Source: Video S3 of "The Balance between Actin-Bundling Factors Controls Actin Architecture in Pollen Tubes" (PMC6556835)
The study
The authors ask how different actin-bundling proteins, fimbrin FIM5 and the LIM-domain proteins PLIM2a and PLIM2b, work together on actin bundles in the shank (the part behind the tip region) of Arabidopsis pollen tubes. They compare wild type with single, double and triple loss-of-function mutants.

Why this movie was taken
It is one of four matching movies of actin filament dynamics in the shank, one each for wild type, fim5, fim5 plim2a plim2b and plim2a plim2b. From the file order this is the fim5 plim2a plim2b triple mutant; the frames carry no genotype label, so this is not certain. Actin filaments are labelled with Lifeact-EGFP, shown in grey (brighter = more label). Single panel, an enlarged region of one living pollen tube. Images were taken every 2 s, and the printed clock runs from 0 to 38 s; playback is 5 frames per second. No scale bar is visible in the frames supplied.

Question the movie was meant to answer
How are actin filaments arranged in the shank of this pollen tube, and how do their shape and position change, if at all, over time?

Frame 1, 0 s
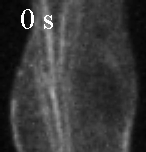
The shank of a pollen tube is a transport corridor: myosins carry organelles and wall-material vesicles along actin bundles running lengthwise. In angiosperm pollen tubes generally, cargo moves tipward along the cortex and back through the centre, a pattern called reverse-fountain streaming. Bundlers hold the filaments together: fimbrin FIM5 crosslinks neighbouring filaments, and the LIM-domain proteins PLIM2a and PLIM2b also bind and bundle them. Loss of FIM5 alone is known to disorganise the longitudinal shank bundles (PMC6321563). This tube is probably the triple mutant, though nothing in the frame identifies it, so the question is whether its bundles stay organised and in place.

At 0 s the tube still has longitudinal bundles. Lifeact-EGFP marks a prominent one through the interior, off-centre and almost straight, turning by only a few degrees where its label dims partway along. Fainter strands accompany it on both sides. Other bundles follow the cortex on both flanks, but only for part of its length. Between them, most of the cytoplasm carries only diffuse label, from unbound probe, fine unresolved filaments or out-of-focus actin, and a rounded zone in the widest part of the tube is especially poor in it, perhaps where a vacuole or large organelle lies. The arrangement is therefore sparse and uneven, although strands outside this optical section would be missed. One frame cannot show whether these bundles hold their course; the coming frames can.

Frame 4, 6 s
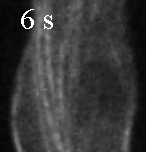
The interior bundles stay longitudinal but are not held still, and within seconds the label is shared among them differently. Up to 4 s the prominent bundle keeps its gentle course while one end shifts toward the near flank, by about 4% of the tube width there. The neighbouring bundle leans the other way at that end, so the pair converges like a V.

The sharpest change falls between 4 and 6 s. The prominent bundle dims and becomes diffuse toward the end where the strands converge, while a strand beside it on the near-flank side, only faint before, becomes distinct; three to four roughly parallel strands of similar strength now replace the single dominant one. The interior array as a whole carries nearly the same label as before, so actin has mainly been redistributed rather than lost. Filaments may have splayed off the prominent bundle and joined the strand beside it, or bundles may have tilted through the optical section; images 2 s apart cannot separate these. Myosin-driven streaming probably supplies the lateral force, although streaming is not imaged.

The flanking cortical bundles and the tube outline keep nearly the same course, so the tube has not simply drifted. Movement alone does not report missing bundlers: in the wild-type tube imaged the same way, shank bundles also shift and pair within seconds.

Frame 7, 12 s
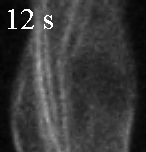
Dominance passes from one interior bundle to its neighbour. The strand nearest one flank, only faint at the start, brightens steadily from 8 s and by 12 s is the strongest continuous bundle. The originally prominent bundle has not vanished: it probably survives as the dimmer strand running roughly parallel beside it, holding nearly the same place and brightness since 6 s. Filaments may have zippered sideways into the brightening bundle; bundles in plants are thought to form by such a 'catch and zipper' process (PMC3426786), which needs some crosslinker, perhaps FIM4 if FIM5 is missing, since FIM4 backs it up (PMC6321563). A strand moving into focus would look similar. These strands mostly hold their course, so this phase is gentler than the jump at 4–6 s.

The third strand is less stable. At one end, oblique strands sharpen by 12 s and meet it at an angle, making a bent path beside the large actin-poor zone. A vacuole or large organelle could be excluding actin there, and streaming could be bending the strands around it.

On the near flank, a short cortical segment now angles inward with a gap beside it, while the cell edge itself stays put, which suggests local loosening of actin from the cortex; the opposite flank changes little.

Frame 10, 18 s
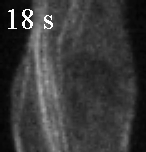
The third strand closes on the original bundle, so the interior actin gathers into a looser, ribbon-like array beside the dominant bundle. The dominant bundle keeps its smooth course throughout, and the original bundle beside it holds a nearly constant distance, so individual bundles can persist here for many seconds. The third strand does the moving: by 14 s it leans inward along the middle of this region, and by 18 s it and the original bundle form one broad band there, with fine strands only partly resolved. Farther along, toward the other end, a separate third strand can still be seen. Lateral forces from streaming probably press the strands together, with residual crosslinking perhaps keeping them aligned. Close packing need not mean tight bundling, and focus shifts could contribute.

At one end, the oblique strand has shifted toward the main array and bends sharply into a fainter, beaded stretch, so buckling or local thinning continues beside the persistent actin-poor zone.

On the loosened flank, the inward-angled strand is now traceable over a longer distance and lies farther from the cell edge than at 12 s, although the edge has not moved. It has probably peeled further from the cortex, although more of it may simply have come into focus.

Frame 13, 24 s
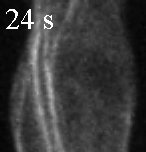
The loose ribbon sorts itself into two compact bundles, so the shank actin can still form tight bundles even while their grouping keeps changing. The dominant bundle stays continuous. Beside it, the original bundle and the third strand that closed on it consolidate into one: along the middle of the region this partner already matches the dominant bundle by 20 s, and by 24 s it is compact along nearly its whole length, with a clear actin-poor gap between the two. Side-by-side zippering by residual crosslinkers probably explains this better than new polymerization, since the diffuse strands disappear as the bundle sharpens and the interior label around mid-length in total hardly rises; focus change could add to the effect.

The oblique strand has also been captured, or at least brought alongside. Its beaded stretch fades by 20 s, its end swings toward the second bundle, and by 24 s the two converge in a Y, with a thin branch continuing straight. The earlier bend there therefore gave way to realignment. The dominant bundle now bows slightly toward the near flank, suggesting that lateral force still bends it. The loosened strand on that flank remains separate from the cell edge.

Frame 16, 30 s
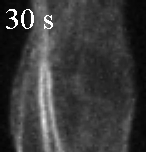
The two interior bundles are now coming together from one end, like a zip closing. The dominant bundle does most of the moving: its bow toward the near flank straightens and it swings inward, most clearly from 26 to 30 s, while its partner holds its course. By 30 s they meet where the Y had been, yet stay separate farther along. Streaming forces or released bending tension probably push them together, and residual crosslinkers could then hold them. However, the joined stretch is dimmer than either bundle just beyond it, whereas two fully superimposed bundles should look brighter; part of it has probably tilted out of focus, so true fusion is unproven.

The oblique branch fades by 28 s while the straight one persists, so my earlier reading of its capture looks too strong: its contact was brief, or it left the focal plane. The loosened strand stays off the near cortex, making this interior motion a local rearrangement rather than whole-tube drift.

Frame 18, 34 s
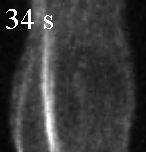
The two interior bundles have drawn together over most of their visible length, and the shank now carries one main cable. The gap between them fills along the middle by 32 s while their far ends still diverge; by 34 s those ends have closed too. The dominant bundle does most of this moving, while its partner stays almost in place at the far end. Their spacing has shrunk from about a tenth of the tube width at 26 s to about 4% now. The merged stretch is brighter than either bundle was and about as bright as the two added together, which suggests they lie on top of or tightly against each other. Part of the earlier gain came with more label entering this section up to 32 s, probably from better focus or from actin moving into it. Streaming probably pushed them together, and remaining crosslinkers may hold them.

Contact is not complete: a dimmer partner is still partly resolved along the middle at 34 s, although the far end is already compact. The formerly dim joined stretch now sharpens into a thin line, consistent with its having been out of focus.

The loosened strand forms a longer curve, still off the near cortex. It bows slightly outward as the interior bundles move inward, so whole-tube drift cannot explain the merger.

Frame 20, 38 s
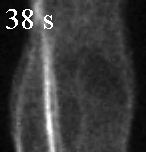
The merged cable begins to part again, so the two interior bundles were not locked along their whole length. At 36 s a dim partner still lies tight against the main cable, which is brightest in one short stretch where the two are hardest to tell apart, but their spacing has already begun to widen along the middle. By 38 s a narrow actin-poor gap runs between them through that region, about 6% of the tube width from cable to partner, compared with 4% at closest contact; toward the other end they blend into a broader, more diffuse stretch.

The parting is partial. The main cable keeps the brightness it gained while the partner stays dimmer than before contact, with their combined signal almost unchanged since 32 s. Some filaments have therefore probably passed into the main cable and stayed there as the rest were pulled off by streaming forces, although tilt between focal planes could also reveal the gap.

The main cable stays continuous and straightens slightly, and the loosened strand remains off the near cortex. Over 38 s, then, this shank keeps few but persistent lengthwise bundles that shift, pair and partly separate within seconds. That behaviour alone does not show weak crosslinking: two bundles in the matching wild-type tube also converge over about 30 s and remain partly resolved.

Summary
The pollen tube shank uses lengthwise actin bundles as tracks for myosin-driven organelle and vesicle transport; fimbrin and LIM-domain proteins bundle the filaments. Here Lifeact-EGFP marks a few interior bundles, mostly on one side of the tube, plus partial cortical bundles.

At 0 s one almost straight interior bundle is prominent. Between 4 and 6 s it dims and several parallel strands share the label, while the interior total hardly changes. By 12 s a neighbouring strand, faint at first, has become dominant. The original bundle probably persists beside it; a third strand closes on it by 18 s, and together they form a second compact bundle by 20–24 s. The pair converges from one end by 30 s, lies together over most of its length at 34 s, and partly separates by 38 s, leaving a bright cable beside a dimmer partner. Meanwhile, a strand on the near flank angles inward from the cortex by 12 s and stays off it.

Streaming forces probably drive this regrouping, with remaining crosslinkers holding some contacts. Streaming itself was not imaged, and focus changes could contribute.

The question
The actin in this optical section forms few, unevenly spaced, mostly longitudinal bundles, with a few oblique strands. Individual bundles persist for many seconds and stay nearly straight, but they shift sideways, exchange brightness (4–12 s), pair (18–24 s), converge (26–34 s) and partly separate (36–38 s). The tube outline stays put, so drift cannot explain this.

The matching movies help to read it. The wild-type tube also has longitudinal bundles, and two of them converge to a similar spacing over about 30 s, so pairing and regrouping are not by themselves a mutant sign. The fim5 tube looks very different: its bundles are curved and oblique, averaging about 44° from the tube axis, against about 11° here, 6° in wild type and 15° in plim2a plim2b. If the file order gives the right genotype, losing PLIM2a and PLIM2b as well as FIM5 leaves the bundles more nearly lengthwise than losing FIM5 alone, which would mean the LIM proteins contribute to the fim5 disorder. This is one tube per genotype, so it needs confirmed labels and more tubes. Without a scale bar I cannot give speeds.

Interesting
1. An actin-poor zone persists beside the interior bundles in the widest part of the tube (0–38 s). A vacuole or large organelle may exclude actin and push bundles aside. The zone is clear, its identity a guess. Imaging a tonoplast marker with Lifeact would test it.

2. As the pair touches, the main cable brightens while its partner dims, their sum staying nearly constant from 32 to 38 s, and the main cable keeps the gain as they part. Filaments may pass from one bundle to the other on contact. The change in brightness is clear; its cause is uncertain, because the two overlap and focus could shift. Photoactivating actin in one bundle before contact would show whether labelled filaments end up in the other.

3. The near-flank strand leaves the cortex while the cell edge stays fixed, and the far-flank bundle keeps its place but slowly dims. Cortical anchoring may differ locally, or one strand may have come into focus as another left. My confidence is low to moderate. Volumetric imaging with a plasma-membrane marker, followed by laser cutting of the strand to see whether it recoils, would test attachment and tension.

